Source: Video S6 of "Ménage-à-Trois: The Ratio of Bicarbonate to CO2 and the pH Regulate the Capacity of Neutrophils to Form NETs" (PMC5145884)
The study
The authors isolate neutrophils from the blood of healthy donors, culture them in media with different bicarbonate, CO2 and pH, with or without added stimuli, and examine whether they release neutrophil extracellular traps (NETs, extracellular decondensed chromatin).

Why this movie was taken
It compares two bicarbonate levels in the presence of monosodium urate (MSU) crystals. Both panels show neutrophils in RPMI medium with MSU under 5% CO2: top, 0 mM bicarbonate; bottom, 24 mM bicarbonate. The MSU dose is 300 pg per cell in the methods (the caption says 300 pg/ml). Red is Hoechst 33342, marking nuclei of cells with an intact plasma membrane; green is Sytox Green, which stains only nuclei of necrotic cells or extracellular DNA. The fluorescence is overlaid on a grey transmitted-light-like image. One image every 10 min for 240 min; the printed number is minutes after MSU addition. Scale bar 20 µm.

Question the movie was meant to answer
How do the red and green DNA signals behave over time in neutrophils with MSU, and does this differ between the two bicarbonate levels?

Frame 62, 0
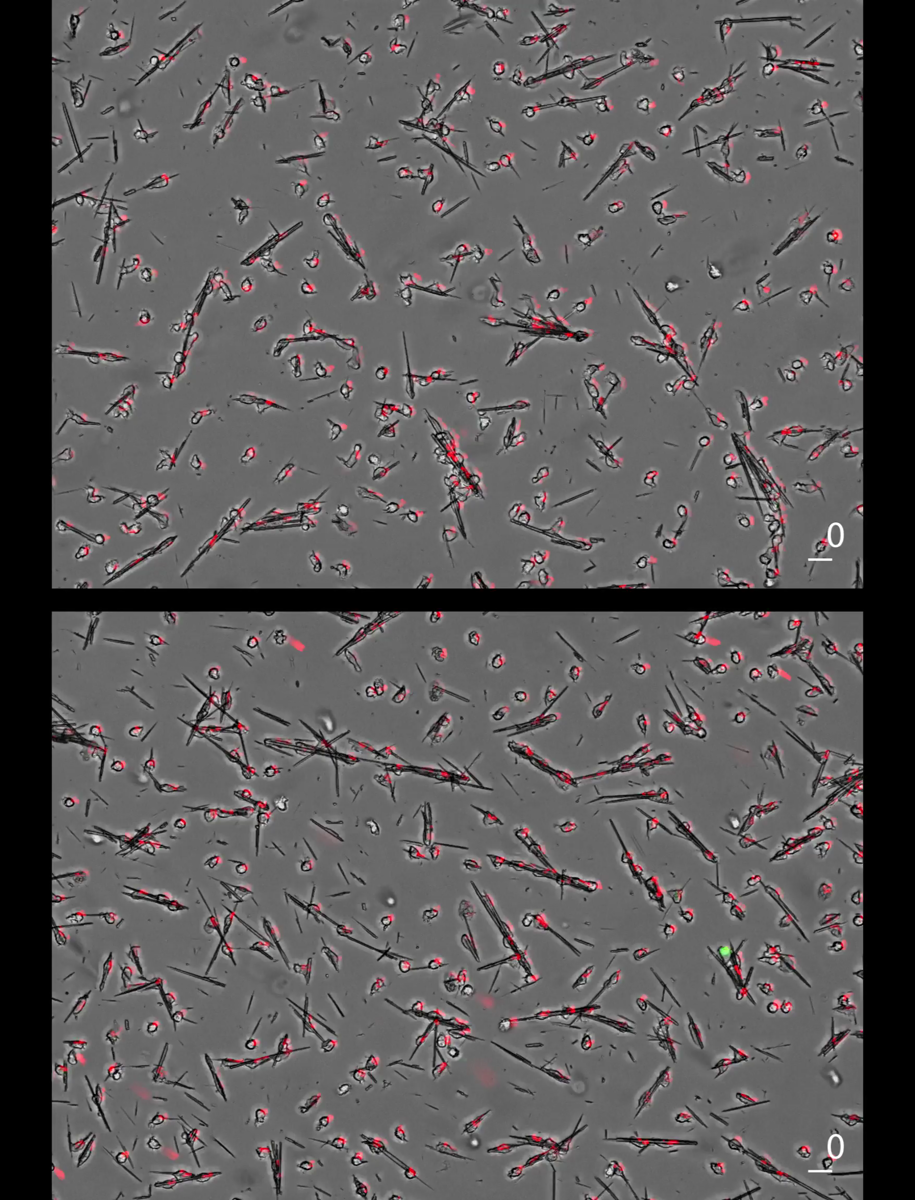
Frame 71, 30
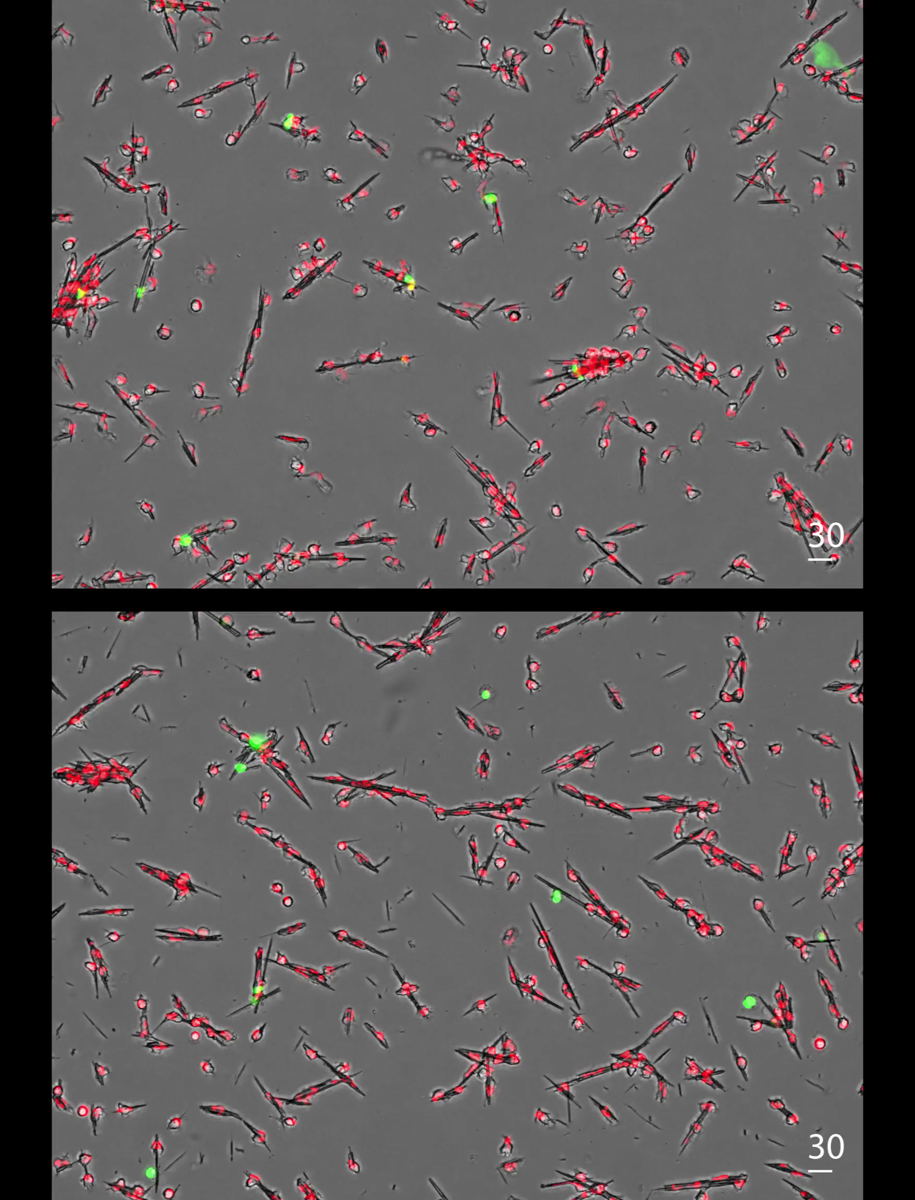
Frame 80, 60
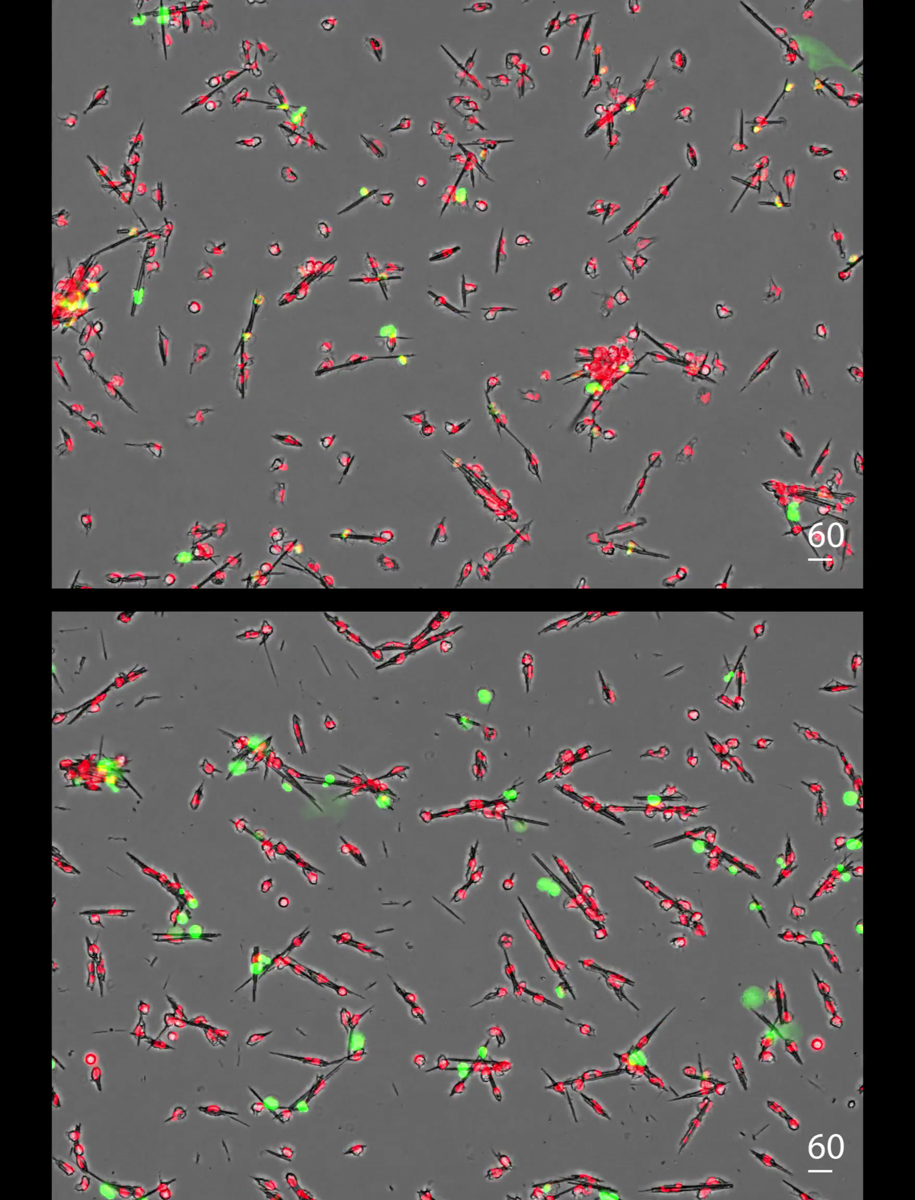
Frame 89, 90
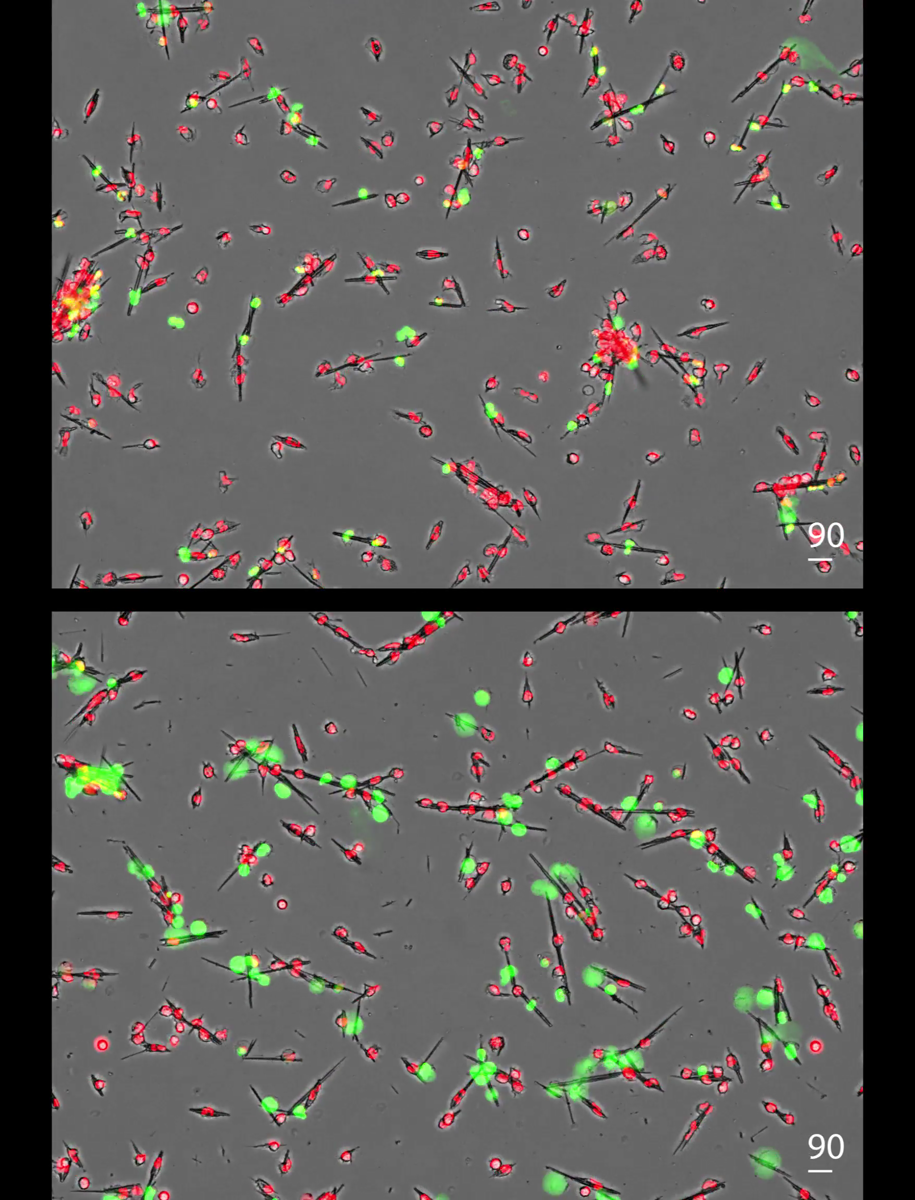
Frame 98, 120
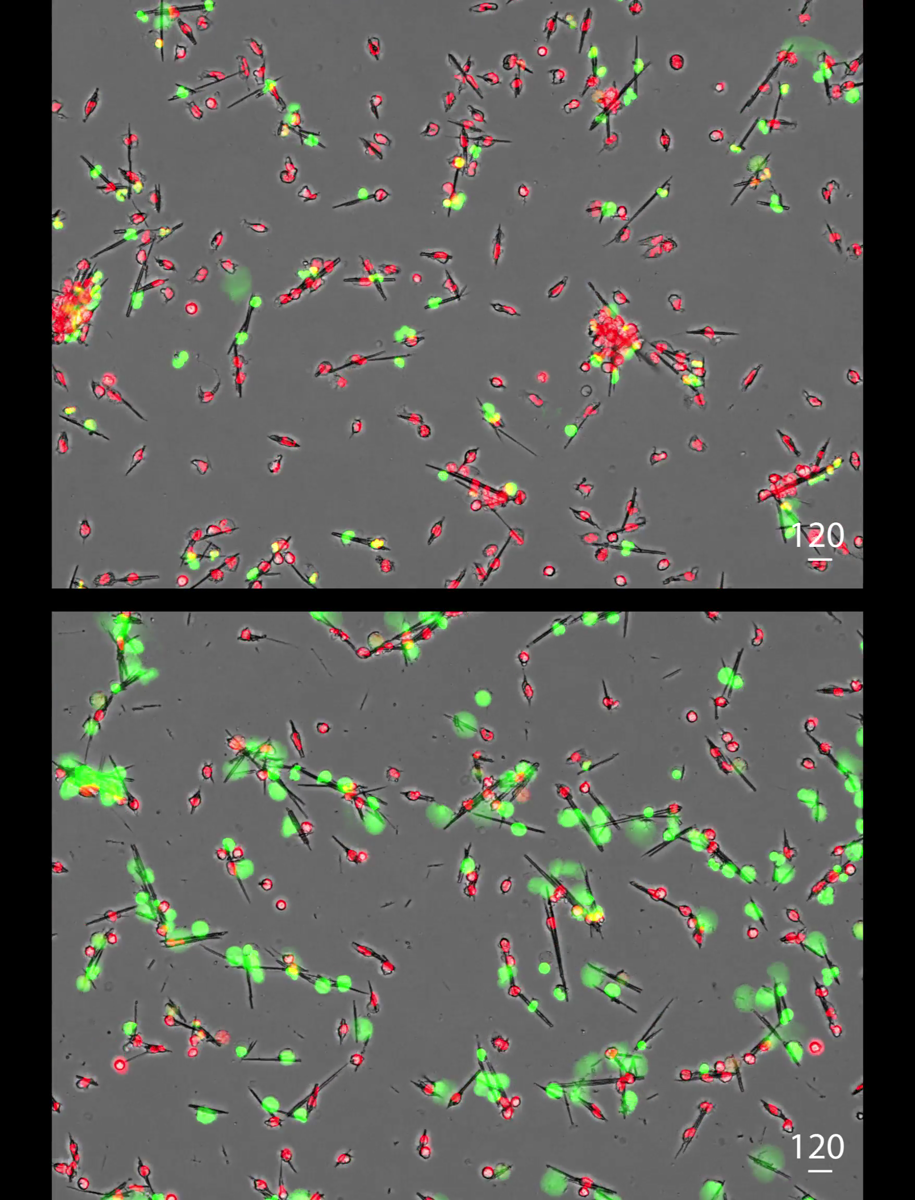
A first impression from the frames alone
Crystal collection and death are uncoupled: the medium that clears needles best kills least. Seen: without bicarbonate nearly all loose needles leave the open spaces within about 10-30 min, while with bicarbonate many small needles remain free, some to 240 min. Yet the bicarbonate population loses membrane integrity more. If death simply followed capture, the order should be reversed. Inference: low bicarbonate (or its pH) probably leaves adhesion, crawling and perhaps uptake intact while restraining a later step such as oxidant production, granule protease release or chromatin loosening. Unequal starting crystal numbers could contribute.

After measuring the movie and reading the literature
Low-bicarbonate neutrophils clear needles faster, die less
In one pair of fields, neutrophils without bicarbonate removed almost all loose urate needles within half an hour (6 of 73 left) while those with bicarbonate left 47 of 111, but the bicarbonate field also started with more crystal, and by the end cells on crystal were dead more often than nearly crystal-free cells in both media, so collection and death are not shown to be uncoupled.

What cannot be tested here comes first: there is one field per condition, no movie repeats the crystals, crystal dose was unequal, and uptake was neither proven nor blocked. Cause and mechanism are therefore untested.

Neutrophils meeting urate needles gather them, and many later lose membrane integrity. The first reader noticed that the medium without bicarbonate is emptied of loose needles faster, yet its cells die less, and concluded that the two are uncoupled.

The observation holds. Loose needles fall from 73 to 6 by 30 min without bicarbonate and from 111 to 47 with it, in the same direction at 7 of 7 detector settings. On ground seen before and after a stage jump, 63 of 67 versus 62 of 98 are gone. By 240 min, 113 of 266 nuclei are green without bicarbonate and 180 of 248 with it. The file plays 20 min before 10 min, and its title card reads 48 mM where caption and figure read 24 mM.

The interpretation is half right. The bicarbonate field began with about 1.7 times the needle pixels, and its cells hold 1.4-1.6 times as much each. At 240 min, nuclei with almost no needle nearby are green less often than the rest: 9/52 versus 104/214, and 12/27 versus 168/221 with bicarbonate. The dose response is not clean: it plateaus at high load, and the lowest bicarbonate bins are flat at some settings. At equal local load bicarbonate is still associated with more death at 120-240 min, but not detectably at 90 min. Without crystals, S3 has 152 versus 52 green objects at 240 min, many of the 52 small and faint. Two contributions fit better than uncoupling.

Why do needles remain? Not early death: 8 of 275 and 9 of 274 nuclei are green at 30 min. With bicarbonate fewer nuclei are lightly loaded (23 versus 71 at 20 min), and more of these stay put (11/23 versus 9/71). That difference is gone by 60 min, reverses for loaded nuclei at 90 min, and has no early counterpart in S3. Tiles matched for starting needles disagree: 6-8 needles, 0 of 21 left versus 8 of 23; under 6 needles, 4 of 23 versus 2 of 10. Dose and medium cannot be separated.

The paper plots the death effect (Fig. 8A) and proposes that acid spares phagocytosis while blocking NETs (Fig. 10); I found no needle count in it. The nearest result, PMC4560393, reports faster movement, more uptake and longer survival in acid; PMC5329032 reports blocked NETs with stable phagocytosis. What is left is a modest urate-needle instance of a known pattern.

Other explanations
1. Unequal crystal dose and searcher depletion alone explains the leftover needles (about 40%). For: about 1.7x needle pixels at 0 min, fewer low-load cells with bicarbonate; tiles with under 6 starting needles show no difference (4 of 23 left versus 2 of 10). Against: tiles with 6-8 starting needles kept 0 of 21 versus 8 of 23, and tiles at 90-130 needle px per cell kept 2 of 30 versus 25 of 67. Twelve tiles from one field each, so not excluded.
2. Bicarbonate cells die before they can collect (under 5%). Against: at 30 min 9 of 274 nuclei are green, 8 of 275 in 0 mM.
3. Late settling refills the bicarbonate field (about 15%, contributory). For: out-of-focus objects at 0 min; loose needles rise from 41 to 49 between 10 and 20 min in the common area. Against: 23 of 61 are in place from 20 to 30 min.
4. Detection, stage or time-order artefact (about 3%). Against: threshold tests, common-area count and clock ordering keep the difference.
5. Strict uncoupling of capture and death, as proposed (about 10%). For: higher bicarbonate death at matched local load at 120-240 min; weak or absent load trend among the lowest bicarbonate bins. Against: cell-associated crystal per cell is higher with bicarbonate, which meets the first reader's own refutation condition if association is taken for uptake (not proven), and load is associated with death overall.

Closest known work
Nearest: PMC4560393 (opened): human neutrophils at pH 6.0 versus 7.4 polarise more readily, travel a longer path at faster speed, take up more particles, have a smaller oxidative burst and survive longer. Same: more movement and uptake with less death at low pH. Differs: zymosan/fMLP, acid titration, apoptosis; no urate or NETs. Left as new: only the loose-needle clearance difference for urate crystals between bicarbonate levels, and the load-matched death comparison, in one pair of fields.
PMC5329032 (opened): acidosis inhibits ROS-dependent NETs in bicarbonate and HEPES media while phagocytosis is stable. Differs: PMA and immune complexes, S. aureus particles/beads.
PMC5816902 (opened): rising pH promotes NADPH-oxidase ROS, histone cleavage and NETs; no crystals in the passages found.
PMC5767187 (search listing only): alkaline pH promotes oxidase-independent NETs via calcium.
PMC5670218 (opened): crystals including MSU cause neutrophil necroptosis with DNA release; no bicarbonate test seen.
PMC3432456 and PMC3517988 (opened): MSU uptake and NET formation by neutrophils; no pH or bicarbonate series in the passages read.

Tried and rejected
Whole-frame correlation as a motility measure: dominated by stationary crystals, and no early difference in S3. Long-needle opening to count free needles: misses short ones (it reads 22 versus 182 free skeleton px at 30 min but 21 versus 16 at 60 min, no lasting difference), so used only for load. Nuclear persistence over all cells mixes loaded with unloaded ones; split by load. Death before collection: rejected from counts at 30 min. Needle identity to 240 min: rejected, almost none stay in place.

